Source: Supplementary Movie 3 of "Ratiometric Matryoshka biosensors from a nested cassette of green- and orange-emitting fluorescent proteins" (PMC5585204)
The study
The authors build sensors in which a stable orange fluorescent protein (LSSmOrange, the reference) is nested inside a green reporter protein. One of them, MatryoshCaMP6s, is a calcium sensor based on GCaMP6s: its green emission is brighter when calcium is higher.

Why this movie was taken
To test the sensor in an intact plant. The root of a living Arabidopsis seedling (7-9 days old, rdr6-11 silencing mutant background, sensor driven by the UBQ10 promoter) is filmed by confocal microscopy; the matching figure calls it a lateral root. NaCl in growth medium is added at 147 s (estimated final concentration about 50 mM). Single panel: each frame is an average z-stack projection of the green (500-540 nm) to orange (570-650 nm) ratio. Colour scale 0 to 6, from dark blue (low) to white (high). A mask made from the orange channel makes the background black. Clock in seconds, 0 to 360 s, 84 frames, so about 4.3 s apart. Scale bar 50 µm.

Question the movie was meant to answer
Does the green-to-orange ratio in the root change after salt is added, and if so when, where and for how long?

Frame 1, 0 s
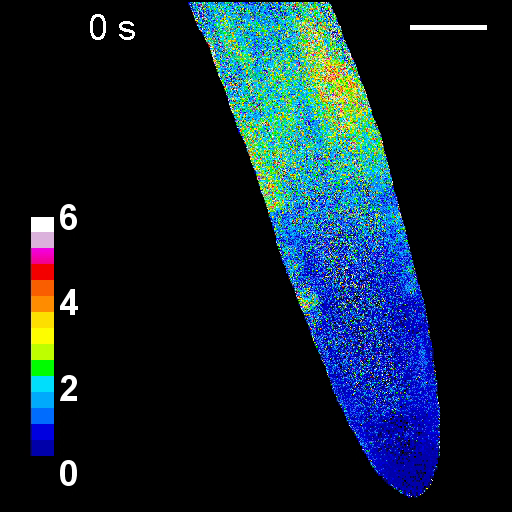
The root tip of this living Arabidopsis seedling is still unstressed, and its cells already differ in their calcium reading. At the apex the root cap covers the meristem, where small cells divide; farther back, cells vacuolate and elongate, with epidermis and cortex surrounding the stele. Plant cells generally hold cytosolic calcium near 100 nM by pumping it into the wall space, vacuole and ER, so opening channels lets it surge down a steep gradient. In other Arabidopsis work, salt is reported to raise cytosolic calcium within seconds [PMC9960406], although some root imaging saw elongation-zone transients only after more than 10 minutes [PMC7503278]; the calcium then feeds the SOS pathway that exports sodium. The salt added at 147 s will test whether and how fast these cells respond.

For now the cap reads about 0.5 and the meristem about 1, while older tissue, probably entering elongation, reads about 2 to 3. One flank there reaches about 4, and the opposite flank has a weaker raised stretch plus a small isolated patch nearer the tip. Because the nested orange reference corrects for sensor amount, these patches probably reflect higher calcium, perhaps spontaneous or touch-induced transients, though pH or autofluorescence could contribute. One frame cannot tell steady from passing; speckle in the core probably reflects weak signal from deep tissue.

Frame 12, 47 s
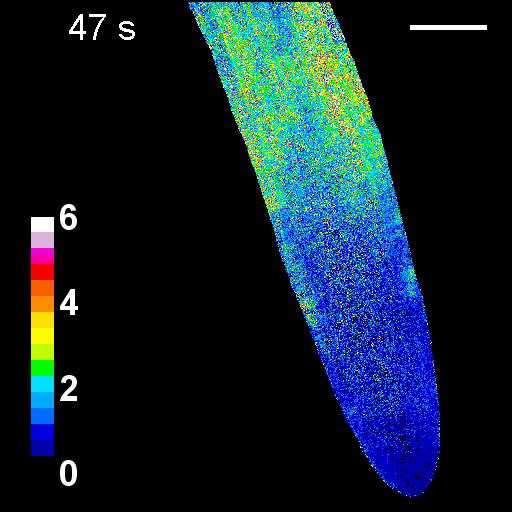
The unstressed root is holding its regional calcium pattern while a few surface cells flicker on their own. The older tissue stays raised for the whole 47 s and the cap and meristem stay low, so that gradient is a standing baseline rather than a passing wave. Within the older tissue the sharp peak on one flank has softened and the opposite flank has risen slightly, a modest redistribution.

Nearer the tip, the small patch on one flank holds above 3 for about 25 s, dips to about 2.5 by 30 to 39 s, and recovers to about 3 by 43 to 47 s in nearly the same place. Over the same stretch a spot on the opposite flank strengthens to about 2 to 3, so the two sides overlap in time without sharing one rhythm. Each is probably a local transient in one or a few epidermal or lateral root cap cells, where channels open briefly and pumps then clear the calcium. Any salt response must therefore stand out from this background in extent or synchrony.

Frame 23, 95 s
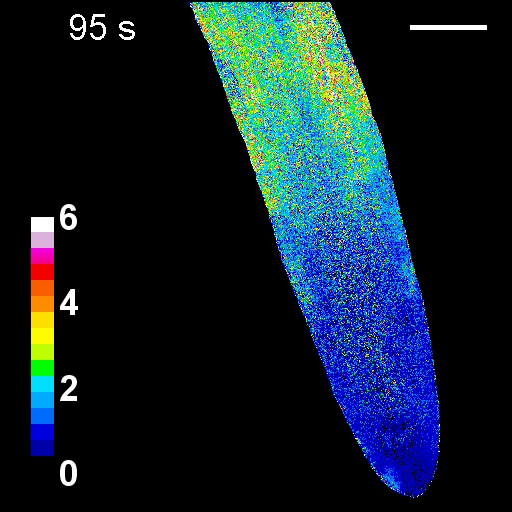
The root is still unstressed, and a few outer root cap cells now raise their own calcium reading while the rest of the cap stays low. Near the apex, on one flank, a small patch appears by 65 s, reaches about 2 around 78 s and is still there, slightly weaker, at 95 s. Because it stays local, probably only a few cells are letting calcium in, perhaps spontaneously or after touch. Ageing outer cap cells could also leak calcium or change pH, and the ratio cannot separate these causes.

Farther back, the spot on the same flank is strongest around 56 s, fluctuates, and has largely subsided by 95 s; the opposite spot lingers and then dims. The two overlap for much of this interval, though nothing visibly travels between them. The older tissue keeps its raised baseline, with modest shifts along its flanks. Cells here can thus hold small rises for tens of seconds without salt, and these stay confined.

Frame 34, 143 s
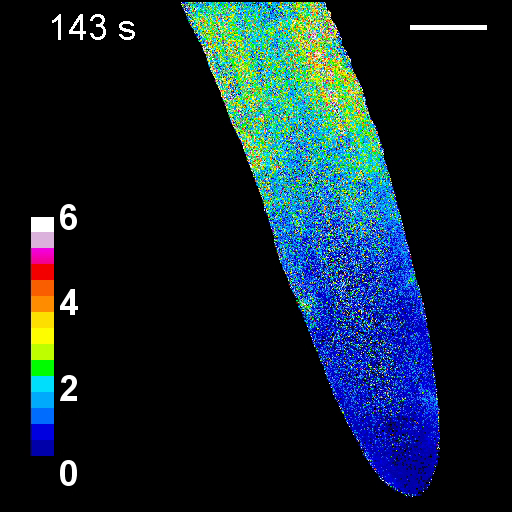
The root reaches the end of its unstressed period still making only local calcium rises, with no coordinated response. The outer cap cells that rose near the apex return to the low cap level by about 112 s, so their rise was reversible, which argues against dying, leaky cells. As it fades, cells on the opposite flank, a little farther back and probably lateral root cap, brighten to about 1.5 to 2, most clearly around 117 to 125 s, and stay weakly raised at 143 s. Nothing visibly links the two. Farther back, the spot on the first flank strengthens again, suggesting that the same cells can fire repeatedly.

In the older tissue, the tipward end of the raised stretch on that flank dims gradually between about 100 and 126 s, so its edge softens; probably one or two cells have cleared their calcium. The main peak across from it persists. The older part of the root suddenly shifts sideways by about 5 µm at 143 s after holding still, so liquid was perhaps already being added, and mechanical disturbance could complicate the coming salt response.

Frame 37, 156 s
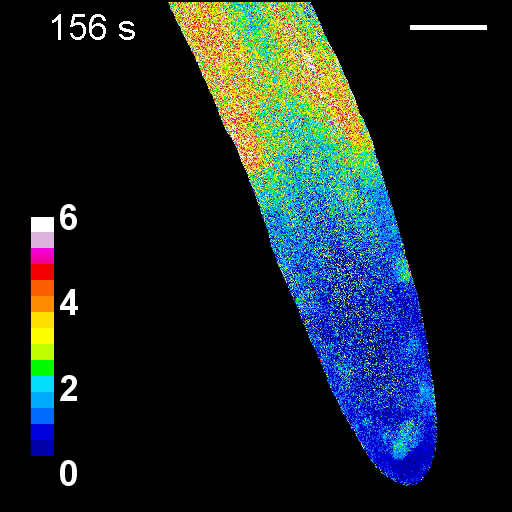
The root is now making a coordinated calcium response: within about 4 to 9 s of salt addition, the older tissue surges on both flanks together. The flank that had been weaker edges up at 147 s, both are clearly higher at 151 s, and by 156 s they average about 4, with brighter cells above that, well beyond the earlier local flicker. The midline lags, which fits epidermis and cortex meeting the salt first, although deep signal is weak. Calcium probably enters through plasma membrane channels faster than pumps remove it. Adding liquid also moved the root, and in similar root imaging medium alone raised calcium, probably through touch or osmotic change [PMC7503278], so those could contribute alongside sodium.

Most of the meristem stays low, so for now the surge is confined to the older side of the existing regional boundary. Separately, a cluster of cells about 30 µm from the apex, where cap meets meristem, jumps to about 2 between 151 and 156 s, and a flank spot farther back brightens. With low tissue between them and the surge, these cells probably sense the stimulus themselves.

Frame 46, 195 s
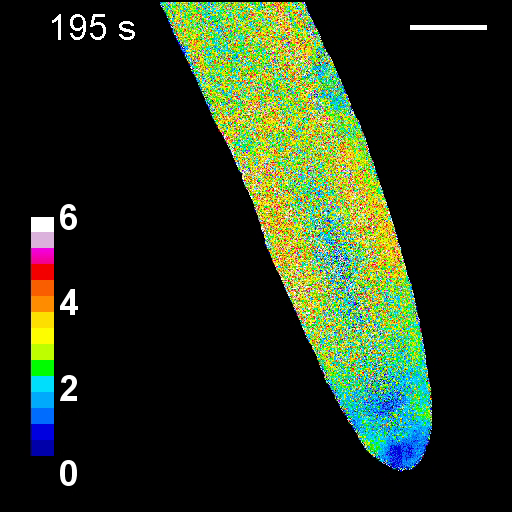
The root has now recruited its meristem and cap into the salt response. A second surge builds behind the apex: a band where cap meets meristem reaches about 3 by 160 s, where cells had brightened just before, and broadens by 164 s. It then extends shootward, flanks first, at roughly 5 to 8 µm/s, while the older surge spreads some 50 µm tipward at about 3 to 4 µm/s. The two meet along the flanks about 160 µm from the apex, joining by about 175 to 182 s, and the midline fills later. The extreme apex responds too, doubling from about 0.5 to just over 1 between 156 and 164 s, then holding there.

This order suggests calcium release relayed between cells, though salt reaching cells at different times or differing sensitivity could look similar. Recovery follows staggered timing: near-tip tissue falls to about 2 by 182 s and part of the older flank dims, probably as pumps and exchangers clear calcium. The tip retreats by about 10 µm while the base of the meristem moves only 1 to 2 µm along the axis in transmitted light, so the meristem is shortening, probably by osmotic water loss.

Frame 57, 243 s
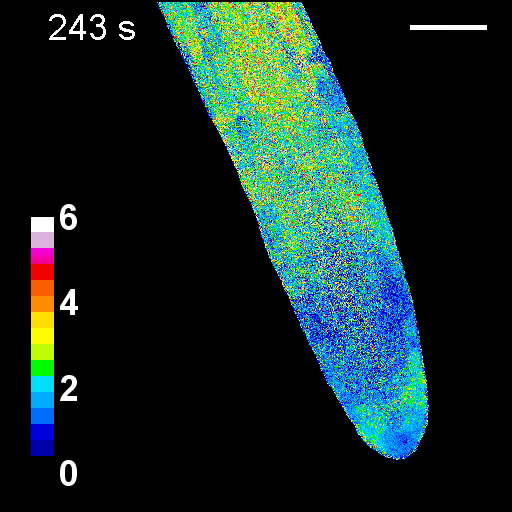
The root is now recovering, and its meristem clears calcium in roughly the order it was recruited. A low zone just behind the cap spreads shootward, first along one flank (by about 212 s), then the other. By 243 s the near-tip meristem flanks are down to about 1.2 to 1.6, approaching their level before salt, while its midline is still near 2. This edge moves at roughly 2 µm/s, slower than the rise, so cells farther back stay raised longer. Probably the channels close and Ca²⁺-ATPases and exchangers return calcium to the wall, ER and vacuole; each cell could do this on its own clock, without a travelling "off" signal.

Two regions differ. Cap cells on both flanks hold about 2 to 2.5, cupping the clearing meristem, and the extreme apex climbs from about 1.1 to 1.4, so the cap sustains a moderate rise while its neighbours recover. In the older tissue, outer cells pass back to or below their starting readings, with patches on one flank dropping to about 1, while the interior still reads about 3.2, above the 2.3 or so it held before salt. The salt remains, so the outer decline suggests a transient signal rather than lasting calcium overload.

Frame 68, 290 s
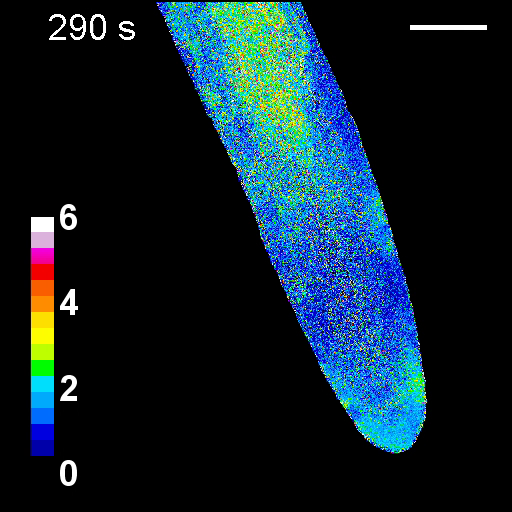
The root's outer cells are clearing calcium well ahead of its interior, and in the older tissue they now overshoot. Along both flanks there, the ratio falls to about 1 to 2, below the raised level those flanks held before salt, while a central column stays near 3.1, above its own earlier 2.3. Probably calmodulin-activated Ca²⁺-ATPases outpace reduced entry in epidermis and cortex. Late salt arrival alone does not explain the interior, since it rose within about 15 s of the flanks. A pH change could contribute: salt-treated Arabidopsis roots become more alkaline in the vasculature relative to outer layers [PMC9960406], and higher pH brightens GCaMP-type sensors. Transmitted light also shows outer protoplasts drawn back from their end walls, so these cells are losing water, and deep signal remains less certain.

Recovery continues shootward from the low meristem, with the interior's raised edge retreating roughly 60 µm. The cap follows its own course: after its early jump, the extreme apex climbs slowly from about 1.4 to 1.75, while one flank stays slightly higher. Probably columella cells have a fast first response and a slow second phase. A small flank patch between meristem and older tissue stands out from about 269 s, suggesting local firing has resumed or lingers there.

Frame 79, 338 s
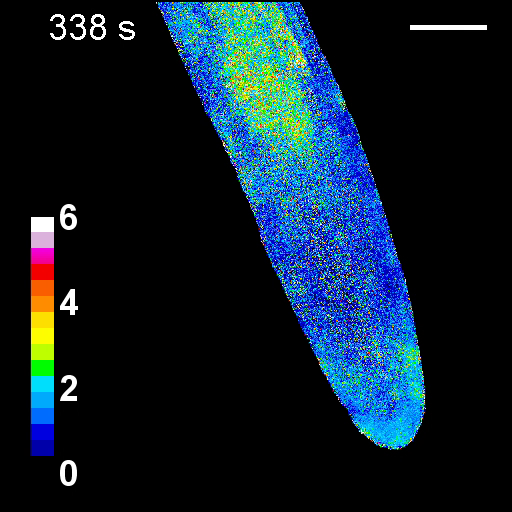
The root has settled into a new pattern: its meristem and most outer cells have cleared their calcium, but the interior of the older tissue has stopped recovering. That central column drifts down to about 2.9 by 312 to 321 s and edges back to about 3.0 by 338 s, more sharply bounded. A narrow strip, probably one cell file, flickers along one side: it is bright at 316 to 325 s, dips at 329 s and is bright again at 334 to 338 s. Slow clearance alone therefore does not fully explain the column; inner cells probably sustain or renew calcium entry, although pH and weak deep signal leave this less certain.

Local firing continues under salt. The flank patch between meristem and older tissue fades by about 308 s, while outer cells on the opposite flank stay near 2.3 to 2.7, with a brief peak at 334 s that subsides by 338 s. The abrupt tipward edge of this stretch suggests an end wall, so the rise is probably confined to one or a few cells. The cap stays mildly raised, near 1.5 to 2, far outlasting the meristem's response.

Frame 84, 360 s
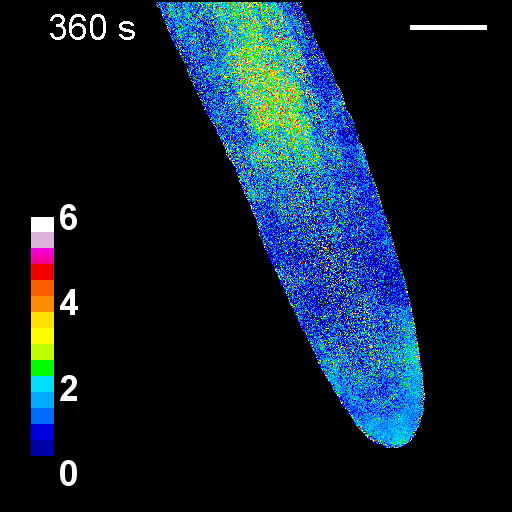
The root ends the movie in a partly recovered state: its meristem and most outer cells stay near 1 to 1.5, while the interior of the older tissue reads about 3.2 more than 200 s after salt, against about 2.3 before it. The column's main body edges up by about 0.2 over these 22 s, continuing a slow renewed rise from its low near 320 s, so its cells are probably letting in slightly more calcium than they clear; cytosolic alkalinization, reported in salt-treated roots [PMC9960406], could also lift the reading, and deep signal remains less certain. The narrow strip beside it has faded by about 347 s, so that brightening was a brief, local event rather than part of the sustained state.

The cap remains mildly raised. Cells on one flank, probably lateral root cap, hold about 2 or slightly more until 355 s, then soften slightly, while the apex eases from about 1.8 to 1.6. No second coordinated surge appears although the salt remains, so most cells answered its arrival with a transient. Without a medium-only control here, sodium, osmotic and touch effects cannot be separated.

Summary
Root cells keep cytosolic calcium low by pumping it into the wall space, vacuole and ER, so opening channels can raise it within seconds. Before salt, this root held a regional pattern: cap near 0.5, meristem near 1, older tissue about 2 to 3 with flank peaks near 4. Small groups of outer cells also made local, reversible rises. After salt at 147 s, both flanks of the older tissue surged by 151 to 156 s, averaging about 4. A second rise began where cap meets meristem at 156 to 160 s and spread shootward through the meristem, while the older surge spread about 50 µm tipward. The two joined along the flanks by about 175 to 182 s, and the midline filled later. The meristem then cleared from its tipward end, its flanks nearing 1 by about 260 s and its midline later, probably as channels closed and pumps and exchangers removed calcium. By 290 s the older outer cells had fallen below their starting level. At 360 s an inner column read about 3.2, against 2.3 before salt, and the cap stayed mildly raised.

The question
Yes, the ratio changes after salt. The movie answers clearly for onset and extent, but only partly for duration and cause. The older flanks rise within 4 to 9 s (151 and 156 s frames), then cap and meristem join, leaving nearly the whole root raised at 195 s; part of the midline is less raised, and the extreme apex has only doubled, to just over 1. The 0 and 95 s frames show only local changes beforehand. The meristem's rise lasts roughly 40 to 80 s at half height, depending on position. The older outer cells are back at their starting level after about 30 to 120 s, soonest on one flank. The interior and cap have not settled to their earlier levels at 360 s. One root without a medium-only control cannot separate sodium from osmotic or touch effects; in similar root imaging, medium alone raised calcium [PMC7503278].

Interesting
1. The older tissue reverses its radial pattern: flanks exceed the midline at 0 s, but the interior exceeds the flanks at 290 and 360 s. Inner cells may sustain calcium entry while outer pumps overcompensate. Alternatively, pH may contribute, since salt-treated Arabidopsis roots become more alkaline in the vasculature relative to outer layers [PMC9960406], which would brighten the green reporter inside. I am fairly sure of the pattern, less of the cause, because deep signal is weak. Light-sheet imaging with a pH sensor and pump mutants would test it.

2. The response has two starting sites, older flanks and the cap-meristem border, and the second rise travels at about 5 to 8 µm/s. The cap may sense salt independently and relay a signal. I am moderately sure of the order, unsure of relay. Local salt delivery with a tracer dye, or removing cap cells by laser, would separate relay from uneven arrival.

3. The tip retreats about 15 µm between 195 and 360 s while the older part barely shifts and keeps its width. In the companion transmitted-light movie, the base of the meristem moves only 3 to 4 µm along the axis in that time, so the meristem shortens rather than slides: about 5% in this interval and 10% since salt. Outer protoplasts in the older tissue also draw back from their end walls, so osmotic water loss is the likely cause. Matched sorbitol and medium controls would test this, and whether the shrinkage itself triggers calcium.

